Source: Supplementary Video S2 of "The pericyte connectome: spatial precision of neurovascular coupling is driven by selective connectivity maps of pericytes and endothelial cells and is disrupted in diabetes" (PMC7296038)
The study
The authors examine how pericytes (contractile cells on capillaries) and endothelial cells of the mouse retina connect and signal to each other, using tracer injection, calcium imaging and vessel diameter measurements in retina wholemounts, plus blood flow imaging in live mice. They compare non-diabetic mice with mice made diabetic by streptozotocin.

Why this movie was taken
It is the non-diabetic example (labelled "wt" in the frames) from the in vivo blood flow measurements used to check the diabetes model; a companion movie shows a diabetic retina. An anaesthetised mouse was imaged through the dilated pupil by two-photon microscopy (10x objective, 920 nm). Evans Blue, injected intraperitoneally 30 min earlier, labels the blood plasma and appears bright in this greyscale single panel; blood cells are unlabelled and darker than the plasma. Recordings in the study were made at 116–400 frames per second; the exact rate here is not given. The label says playback is at 1:10 speed. No scale bar or clock is given.

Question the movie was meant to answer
How do blood cells move through retinal capillaries in a live non-diabetic mouse, and how many pass per second?

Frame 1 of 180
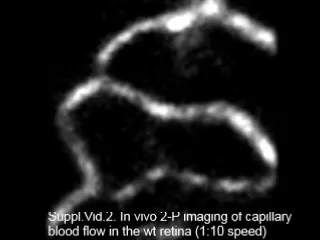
The system is a stretch of retinal capillary network in a living mouse, where branching endothelial tubes carry blood close to neurons. Pericytes wrap these tubes and can constrict them, but neither they nor the endothelium is labelled, so the frame shows only the lumen. Evans Blue binds plasma albumin, which an intact blood-retina barrier holds inside the vessel. Red cells exclude the dye. In capillaries about as narrow as the cells themselves, they usually deform and travel in single file, separated by plasma. Each passing cell should therefore darken a point on the vessel briefly, and counting these shadows over time gives cell flux, the baseline against which diabetic capillaries will be compared.

At this moment the capillaries are open to plasma and unevenly filled with cells. The lowest branch alternates between bright plasma and dark gaps, as expected for spaced single cells. The middle branch holds long, bright plasma stretches beside dimmer, mottled ones that probably contain cells. The limb descending on the left is more evenly dim, perhaps from closely packed or blurred fast cells, or from lying slightly out of focus. The tissue between vessels is mostly dark, giving no sign of gross leakage. One frame cannot reveal flow direction, speed or flux.

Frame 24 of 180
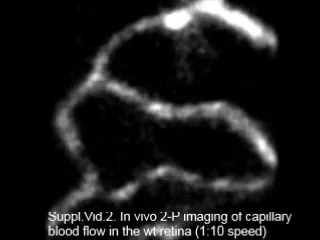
Blood is flowing through every branch in view. The vessel paths hold still while the cell shadows and the Evans Blue plasma between them rearrange from one view to the next. At the three-way junction below the upper arch, the arch's end is dark at first, fills with plasma, darkens again more than once, and is now continuous with the left limb. Cells therefore pass this point repeatedly, and no lasting plug forms. The same spacing pattern reappears a step farther along, so shadows move down the arch toward the junction, along the middle branch toward it too, and along the lower capillary away from the far bend.

The flow is also uneven in time. Cells in the lower capillary quicken by nearly half and then begin to slow, and the arch and middle branch surge at about the same time. A shared upstream push, probably the heartbeat, explains this better than local pericyte action.

The left limb, evenly dim before, now shows a dark gap just above its lower junction, so it carries discrete cells too. The top vessel has gone from broken to nearly continuous plasma, probably because bifurcations divide cells and plasma unequally. No sustained narrowing suggests pericyte constriction, and without a known frame rate these passages cannot yet be converted to flux.

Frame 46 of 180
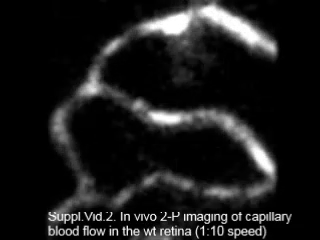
Red cells keep streaming through every branch, and the lower capillary shows single-file transit best: short runs of plasma alternate with dark gaps crossing the lumen. The gaps change place throughout, yet a few remain in view, so cell density there stays roughly steady. The train moves away from the far bend, and its pace sags by about a quarter, then recovers by the end of the interval. The middle branch slows and recovers with it, so the change probably comes from upstream, as the next beat of the pulse would produce.

The middle branch looks wider and mottled. Its cells probably do not fill the lumen, leaving plasma around them. It meets the lower capillary near the far bend, at the edge of the field, yet its shadows move away from the bend as well, and faster than those in the narrower capillary. One branch therefore does not feed the other; a vessel at or beyond the bend probably supplies both.

The middle branch's thin, dim start beside the three-way junction brightened and dimmed earlier in this interval, favouring passing cells over pericyte constriction. The network has shifted slightly as a whole, probably breathing or eye motion rather than vascular remodelling.

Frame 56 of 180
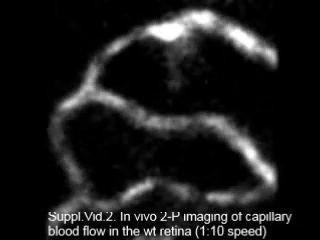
Blood in the middle branch is moving from the far bend back toward the three-way junction. A bright plasma segment near the bend appears successively at the branch's shoulder, its mid-course and then its junction end, in fairly even steps, with a second segment ahead of it reaching the junction earlier. Flow the other way would match the segment lengths poorly.

Shadows also come down the arch, so both streams converge here and the left limb drains them. Plasma now lines all three limbs of the junction, so nothing blocks it.

The lower capillary keeps its single-file train of cells. Its regular spacing makes it look as if it could run either way, but unequal plasma lengths fit clearly better if cells move away from the far bend, by roughly three-quarters of a cell spacing per view. Flow is brisk in both branches, about a third faster than in the recent lull, as expected near the top of a pulse. A brief standstill affects every branch identically and is a repeated movie frame, not a stall, so cells per movie frame cannot be converted directly into flux.

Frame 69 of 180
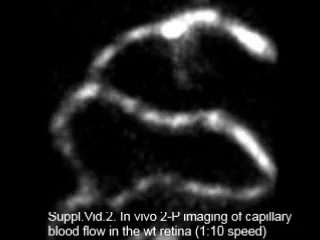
Cells keep passing singly, and a long plasma gap in the lower capillary now shows its direction. This gap, recognisable because it interrupts the regular train, appears next to the far bend and then in two positions progressively farther from it, about equal steps apart, so flow runs away from the bend toward the left limb's lower end. The shadows and plasma segments ahead of it shift by the same amount, each step a little less than one cell spacing, which makes skipped cells unlikely.

The middle branch probably also flows away from the bend, so one branch cannot simply feed the other. The bend lies at the edge of the recorded field, so a supply vessel may join there or just outside it. The middle branch is hard to follow at this moment, because the stretch beside the bend stays plasma-bright throughout instead of releasing one clear segment.

The left limb now looks beaded, confirming discrete cells there. Plasma and cell shadows continue alternating at the three-way junction, without a lasting plug or sustained constriction.

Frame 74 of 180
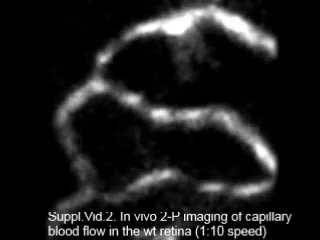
Red cells in the lower capillary are probably moving away from the far bend, and this interval strengthens that reading. One dark shadow, with a plasma segment behind it on the bend side, appears successively farther from the bend, while new plasma follows. The shadow lengthens as it goes, so it probably holds more than one cell bunching together, though a larger white cell or a slight focus change could look similar. The plasma ahead of it becomes one long stretch, so spacing is not fixed even in single file.

At the three-way junction, plasma fills the arch's formerly dim end and then the start of the left limb, as expected if the arch drains there.

The middle branch remains ambiguous: its pattern fits steps away from the bend of roughly one cell spacing, or smaller steps toward it. Its bend-side stretch, previously plasma-bright throughout, now breaks up, so cells do cross it. Only three distinct views occur here, so flux cannot yet be counted.

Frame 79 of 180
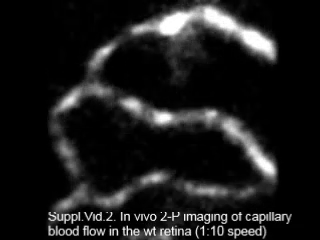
Red cells in the lower capillary are probably moving away from the far bend, now with better support: three plasma segments keep their order and each advances toward the left limb's lower end over three distinct views, while a short new segment follows near the bend. They change length as they travel, so spacing between cells is adjusting en route.

Plasma in the arch likewise steps down toward the three-way junction. The bead at the arch's end appears next at the junction and then, probably, as the bright stretch at the start of the left limb, with a cell shadow behind it. Both routes therefore likely converge at the left limb's lower end, where the short vessel leaving the field would carry their combined flux.

The middle branch is harder to read. Its two plasma beads near the junction reappear in almost the same places, which could mean slow flow or cells advancing about one spacing per view. Its other segments change, so this does not establish a stall, and its direction stays open.

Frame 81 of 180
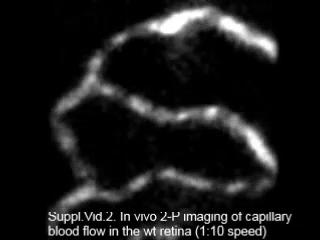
Red cells in the lower capillary advance another step away from the far bend. The plasma segments keep their order and shift together toward the left limb's lower end, while one new segment appears beside the bend. About one cell shadow, holding one or more cells, therefore entered during this step; turning that into flux still needs the real time between distinct views. The short vessel leaving the field fills with plasma, as expected if it drains this route.

The middle branch now favours flow toward the three-way junction. Its two beads and the segments nearer the bend match the new pattern if all move by similar steps, whereas movement away requires uneven ones. This supports the earlier convergence idea, but it is only one step.

Plasma in the arch also moves down, replacing the shadow at the junction. With both streams meeting there, the left limb would drain them, and the lower capillary and middle branch would both need supply from beyond the bend, probably just outside the field.

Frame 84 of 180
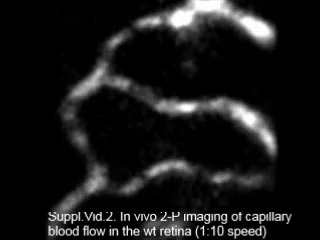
Blood in the middle branch is probably flowing toward the three-way junction, and this interval strengthens that reading. Allowing for a shift of the whole network, probably eye or breathing movement, a bright plasma bead, the dimmer one behind it and the long bright segment near the bend keep their order and advance by similar steps; flow back toward the bend matches much less well. The lower capillary runs away from the bend too: its long plasma segment keeps its length as it moves toward the left limb's lower end, with two shorter ones following.

Plasma beads in the arch also step downward, and a cell shadow now occupies its end while plasma lines the junction. Both streams therefore probably enter the left limb, where plasma reaches the lower junction, though its beads are too alike to track.

The lower capillary's step is only about half a cell spacing, so skipped cells are unlikely there; the middle branch's is closer to a full spacing. The shift also cuts off the bend, hiding newly arriving cells, and flux cannot be counted from this step.

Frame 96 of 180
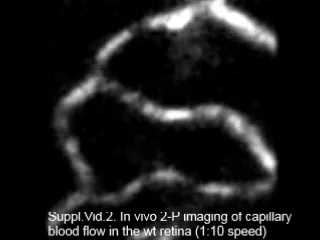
Red cells speed up in every branch that can be followed. In the lower capillary, still running away from the far bend, each advance grows by about half within this interval, and the middle branch surges with it before both start to ease. This is the third such surge, roughly 40 movie frames after the last, so it is probably the heartbeat reaching the capillaries; pulsing flow is known from other mouse retinal capillaries (PMC8842443).

At this pace the advance approaches one cell spacing, so the train looks almost stationary. Segment length gives the motion away: a short plasma segment near the bend, then a longer one behind it, each reappear one place farther along. A stall would have kept each length in place. About 0.8 shadow per view crosses mid-capillary; if every view is one acquired image at 116 per second, that is roughly 90 passages per second at this fast phase.

In the middle branch, a bright plasma segment moves from the shoulder toward mid-course, fitting flow to the three-way junction. The arch fills with nearly continuous plasma before a dark gap returns at its end, while the left limb's plasma rearranges, so cells still pass.

The haze below the arch fluctuates without building up, more like out-of-focus vessel signal than leakage.

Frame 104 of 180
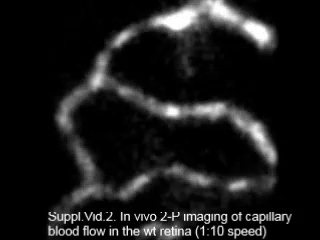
Flow in the middle branch now reads more clearly as running toward the three-way junction. A short plasma segment with a longer one behind it starts on the bend side, reaches the shoulder and probably then mid-course, keeping its order. At the junction, plasma replaces the shadow at the arch's end, then the junction and the start of the left limb brighten, and that brightness next appears lower in the limb. This is what convergence of both streams would produce.

In the lower capillary, the train shifts by roughly half to two-thirds of a spacing, so plasma and shadow nearly trade places at successive views. Half-steps alone cannot give direction, but in the last step segment lengths match better if cells move away from the bend.

Both branches are slowing after the recent surge, and spacing in the lower capillary has widened, so only about half a shadow per view crosses its midpoint. A falling pulse plus fewer arriving cells explains this; no sustained narrowing points to pericytes.

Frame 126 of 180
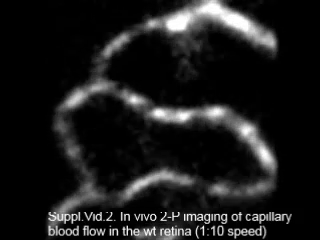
Red cells in the lower capillary are running more sparsely, which makes their movement easier to follow. Long plasma segments repeatedly form near the far bend and move toward the left limb's lower end, each followed by a shadow. Nine steps fit this order, and they are nearly equal, so speed stays low and steady while a later segment lengthens as it moves. Flow away from the bend is now well supported. Only about one new shadow enters for every two views, so cell flux here is lower than during the tightly packed trains. The steadiness of the speed means that cell supply, not only pace, has fallen. Plasma can keep flowing while fewer cells arrive, probably because an upstream branch divides them unevenly.

The middle branch keeps stepping toward the three-way junction, at a similarly slow phase, although its recurring bright spots hide this to the eye. A shadow midway down the arch probably reaches its end as plasma brightens the start of the left limb, again fitting convergence. No lasting plug or sustained narrowing appears, so these frames do not implicate pericyte constriction.

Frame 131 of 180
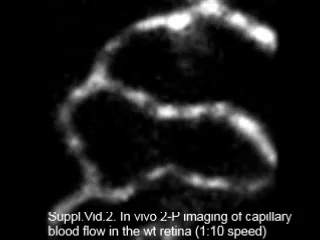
Red cells in the lower capillary are moving away from the far bend, and this interval gives one of the clearest sequences so far. A long plasma segment, a short bead and a longer segment behind them keep their order over three distinct views. All advance toward the left limb's lower end, until the leading plasma joins the lower junction. The second step is longer than the first, and the middle branch lengthens its steps at the same time. Flow is therefore accelerating in both, as at the start of earlier surges, which a new heartbeat would explain. About one shadow per step crosses the capillary's midpoint, but only one clear new shadow appears near the bend over both steps. Flux therefore has to be averaged over many passages, because cell spacing is irregular.

Plasma in the arch moves down to its end and then fills the three-way junction, with a shadow and a small bead following, again supporting drainage there. In the middle branch, bright plasma near the bend spreads toward the shoulder in the last step, which fits flow toward that junction, but its other beads cannot be matched confidently by eye. No branch stalls or narrows persistently.

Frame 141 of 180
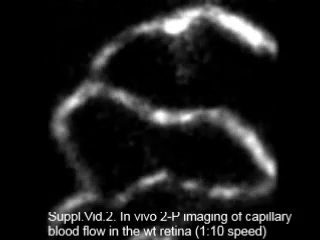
Red cells in the lower capillary keep moving away from the far bend, now followed over four successive steps. A long plasma segment at mid-capillary advances toward the left limb's lower end until it joins the lower junction; at least two more follow in order, moving by similar lengths. These steps are about 40 percent longer than in the slow, sparse stretch, and the middle branch is fast as well, so this is the top of another surge, about 40 movie frames after the last and probably the next heartbeat. About one new segment and shadow enter beside the bend per step, so flux has risen because cells are both faster and more closely spaced.

In the arch, a bead and the longer plasma segment behind it move down in turn to the three-way junction, again supporting drainage there. The bright swelling beside the haze below the arch stays put as this plasma leaves. It is probably a wider lumen or a branch diving out of focus, not a travelling segment.

The middle branch steps toward the same junction by more than one cell spacing, which is why a bright spot seems to recur at mid-course although blood is moving. No lasting plug or sustained constriction appears.

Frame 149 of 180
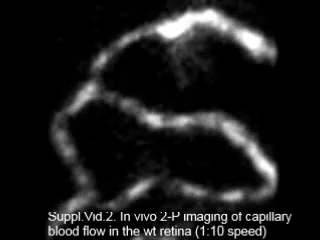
Red cells in the lower capillary advance for three more steps away from the far bend, and unequal plasma lengths make this a strong match. A short bead with two longer segments behind it keeps its order, moving less than one spacing each time, so skipped cells are less likely here. The steps are shorter than a moment ago, so the surge is passing. About two shadows cross the capillary's midpoint over the three steps, giving an average near two-thirds of a shadow per view. Flux per second still needs the real sampling interval, and one shadow may hold several cells.

Plasma in the arch moves down to the three-way junction and then into the left limb, with the next bead following the same route. In the top vessel, beyond the bright swelling, cells go the other way: a plasma bead bounded by shadows steps from the crest outward to the edge of the field. Blood therefore leaves the swelling in both directions, so the swelling, with the haze beneath it, is probably where a vessel from another depth feeds both the arch and the top vessel.

The middle branch's mottled pattern is hard to match by eye, probably because its cells leave plasma around them. No branch stalls or narrows persistently.

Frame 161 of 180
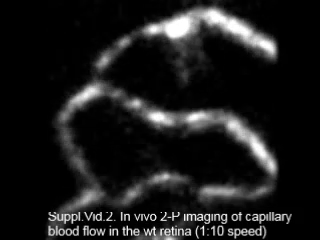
Red cells in the lower capillary keep moving away from the far bend, now through five steps between distinct views. Successive plasma segments hold their order and advance by about half a spacing, the slowest pace of this pulse cycle, and a segment that lengthens near the bend stays recognisable as it passes mid-capillary. Two to three shadows cross the midpoint in these steps, about 0.5 per view, fewer than during the recent surge. If each distinct view were one consecutive image at 116 per second, that would be roughly 60 passages per second at this slow phase, but the true interval remains unknown and a shadow can hold several cells.

The middle branch slows too and becomes easier to read: over the last two steps a bright plasma spot moves from the shoulder toward the three-way junction, with a cell shadow and more plasma behind it.

A bead at the arch's end next fills that junction and then the start of the left limb, leaving a shadow behind. Both inputs probably still converge there, without a stall or sustained constriction.

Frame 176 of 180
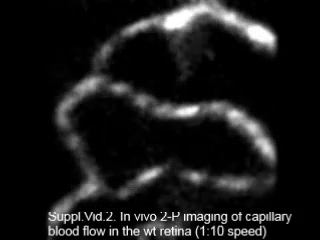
Red cells in the lower capillary keep moving away from the far bend for six more steps, slowly at first and then faster, and the arch and middle branch quicken with them, as another beat would cause. Late in the interval a long plasma segment passes mid-capillary toward the left limb's lower end, and two beads follow it from the bend by similar distances. The two beads start almost merged, then the dim gap between them deepens, probably as a cell between them comes into better view or their spacing changes. About four shadows cross mid-capillary over the six steps, or about 0.6 per view. In the last step the network shifts as a whole; allowing for that, the train advances about as far as in the steps before.

A plasma bead at the arch's end next fills the three-way junction, with a shadow and more plasma behind, again fitting drainage into the left limb. The middle branch's spots recur closely, but their order still fits flow toward that junction.

Perfusion continues without a lasting plug or sustained narrowing, and the haze below the arch does not build up. Flux per second still needs the true frame interval.

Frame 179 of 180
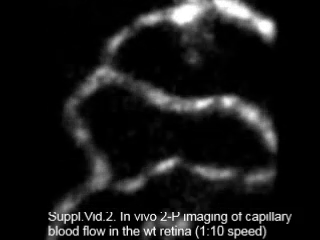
Red cells in the lower capillary advance one more step away from the far bend. After allowing for a shift of the whole network, probably breathing or eye motion, the long plasma segment, the bead behind it and the longer segment following keep their order and move by similar distances toward the left limb's lower end. The step is longer than in several recent views and close to one of the shorter cell spacings, so flow is still quickening in the new surge.

The left limb's lower end becomes broadly plasma-filled while its start dims and mottles, as expected if plasma has passed down it, though plasma from the lower capillary may also contribute. The arch's beads reappear almost in place, which fits a shift of about one spacing at this pace better than little movement. The middle branch's spots fit another step toward the three-way junction.

The haze changes shape with the shift without building up, so leakage is still unsupported. Perfusion remains continuous and mostly single-file in the lower capillary, without a visible lasting stall or constriction; flux per second still needs the true frame interval.

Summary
Red cells exclude Evans Blue, which stays in the plasma, so each cell or cluster crosses a capillary as a shadow between plasma segments. Known biology says endothelium and its barrier retain the dye while pericytes can adjust diameter; neither cell type is labelled here.

Every branch stayed perfused from frame 1 to 179. In the lower capillary, cells travelled mostly in single file away from the far bend. The middle branch also flowed away from the bend, to the three-way junction, where it met plasma and cells coming down the arch (frames 46–56, 79–84, 149–161). The left limb drained both, apparently faster than either, and met the lower capillary at its lower end, so the short vessel there carried blood out. The top vessel ran the other way, outward from the bright swelling (frames 144–149).

Flow pulsed. Speed in the lower capillary rose and fell by about half, peaking near frames 15, 50, 92 and 135, and the middle branch kept step, as a heartbeat would cause. Cell spacing also varied, sparser around frames 111–126 and closer again by frame 141. I saw no lasting plug, sustained narrowing or accumulating leakage.

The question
The movie answers this largely in relative terms. Cells move continuously, mostly singly in the lower capillary, with uneven spacing, a pulsing speed and no stall. Frames 126–161 show this best.

About 45–49 shadows crossed the lower capillary over 71 steps between views, or 0.6–0.7 per view, from about 0.5 in slow phases to 0.9 at a peak. Views are held for two and three movie frames in regular turn, so sampling is even. If each is one acquired image, the 16-view pulse is about 7 beats per second at 116 images per second, plausible for a mouse, but 25 per second at 400, which is not. The rate was therefore probably near the low end, giving roughly 70–80 shadows per second. Published means for mouse retinal capillaries are 83 ± 17 (PMC10266089) and 103 ± 65 cells per second (PMC8842443). Images left out of the movie, or shadows holding several cells, would change this, and one non-diabetic recording cannot show a difference from diabetes.

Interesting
First, the lower capillary and middle branch both carry blood away from the far bend, implying a feeding vessel at or just outside the field's edge. Confidence is high for both directions and moderate for the hidden feeder. A wider stack would test it.

Second, speed pulses together in separate branches, while cell spacing changes without visible narrowing. The heartbeat probably sets the first and uneven splitting of cells and plasma upstream the second. I am sure of both changes, fairly sure of the heartbeat, less of the splitting. Recording the heartbeat with simultaneous line scans in parent and daughter vessels would separate them. Counts in healthy and diabetic capillaries should be averaged over whole beats.

Third, blood leaves the swelling both down the arch and along the top vessel, while the swelling and the haze below it stay put. A vessel from another depth probably enters there; focal leakage is less likely because the haze does not build up. Confidence is good for the outward flow and moderate for the diving vessel. A depth stack and longer dye imaging would decide.

